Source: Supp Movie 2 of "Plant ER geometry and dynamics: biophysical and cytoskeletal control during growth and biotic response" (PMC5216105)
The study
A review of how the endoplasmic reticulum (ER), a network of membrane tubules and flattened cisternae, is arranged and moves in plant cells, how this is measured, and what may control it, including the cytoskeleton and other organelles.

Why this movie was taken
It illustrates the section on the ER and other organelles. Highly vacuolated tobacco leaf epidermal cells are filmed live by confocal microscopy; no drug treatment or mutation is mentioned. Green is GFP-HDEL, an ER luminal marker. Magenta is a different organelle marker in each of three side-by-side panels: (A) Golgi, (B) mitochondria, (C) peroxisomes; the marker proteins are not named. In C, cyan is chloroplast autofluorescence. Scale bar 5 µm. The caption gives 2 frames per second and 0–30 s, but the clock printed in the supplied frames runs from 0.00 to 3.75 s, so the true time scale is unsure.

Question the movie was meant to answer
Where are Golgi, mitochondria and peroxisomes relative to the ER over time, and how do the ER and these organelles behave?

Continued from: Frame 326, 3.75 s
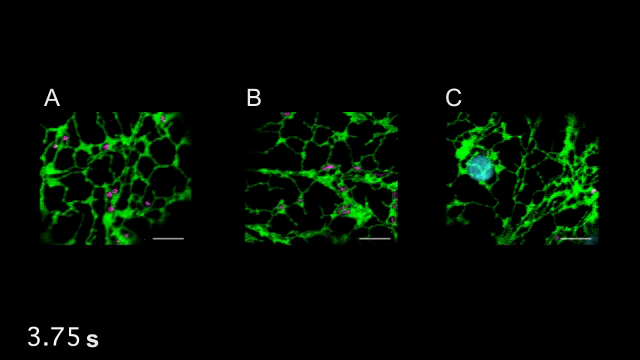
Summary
The cortical ER in these vacuolated leaf cells is a network of GFP-HDEL-filled tubules and cisternae that is rebuilt within seconds, while organelles on or beside it move individually. Around 0–4.6 s, wide ER below the central Golgi cluster partly opens, yet its three bodies barely shift; by 14 s two have moved one way and the third the other. By 18.8 s the mitochondria cell's thick strand has swelled and split into parallel tubules, but two mitochondria beside it have hardly moved. A peroxisome stops, backs up, advances and pauses (14–18 s), then runs about 5 µm in one second; by 27 s it parks beside the chloroplast. Another follows existing ER strands (20–22 s), then races about 8 µm in one second off them, and ER fills in behind it. From 23.5 s one mitochondrion travels about 10 µm along the strand, in two runs.

Actin and myosin XI are known to drive most such motion in plant cells. Shared tracks, engaged separately by each organelle, plus local tethering would explain this, but none is labelled. Images come every half second for 30 s before looping, so bursts of 5–9 µm/s are measurable to that limit; tobacco myosin XI reaches 7 µm/s in vitro (PMC3437519).

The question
The movie answers this partly. It shows positions well: Golgi bodies lie on or within a fraction of a micrometre of ER (0.00, 4.57, 18.82 s), mitochondria sit mainly along strands and branches, and peroxisomes stay in or beside ER (3.75, 18.82 s). In so dense a mesh, proximity does not prove attachment.

It also shows behaviour: Golgi bodies and peroxisomes stop and start, while most mitochondria hold as ER remodels (compare 0.00 with 18.82 s) and a few travel. Some movements coincide with ER shifts, but neighbours often diverge, and one peroxisome overtakes another within a single cisterna (7.5–10.5 s), so ER flow alone does not set their paths. In other work on a related tobacco, speeding up the ER enhanced Golgi and peroxisome movement but affected mitochondria only marginally (PMC13680970), which suits this contrast. The movie shows one cell per organelle, without depth, and cannot identify motors or tethers.

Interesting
First, two mitochondria beside the thick strand shift less than about 0.5 µm while its ER is rebuilt (0.00–30.00 s). Mitochondria can be tethered to ER in tobacco leaf cells (PMC7125145), but a tether to moving ER alone would not hold them, so they may be anchored to the plasma membrane or cortical actin. I am confident of the stability, less of the cause. Optical tweezers could measure restraint, with and without latrunculin B.

Second, a peroxisome slides about 1 µm along the chloroplast rim near 28 s while keeping its distance. This could be a flexible tether, perhaps supporting photorespiration, or confinement by surrounding ER, which was already thickening on the far side. Tweezers work elsewhere supports peroxisome–chloroplast tethering (PMC4809892). Confidence here is low: one event in one plane. Fast z-stacks and trapping such a sliding peroxisome would test it.

Third, forked ER tubules span the chloroplast's face from 0.00 s and still do at 18.82 s, reshaping throughout, but by 30.00 s only a short remnant near one rim is left. Contacts used for lipid exchange may therefore last tens of seconds while being remodelled. I am moderately sure of the change, but not of contact, since focus could alter it. Volumetric imaging with a split-fluorescent ER–chloroplast contact reporter, preferably reversible, would help.

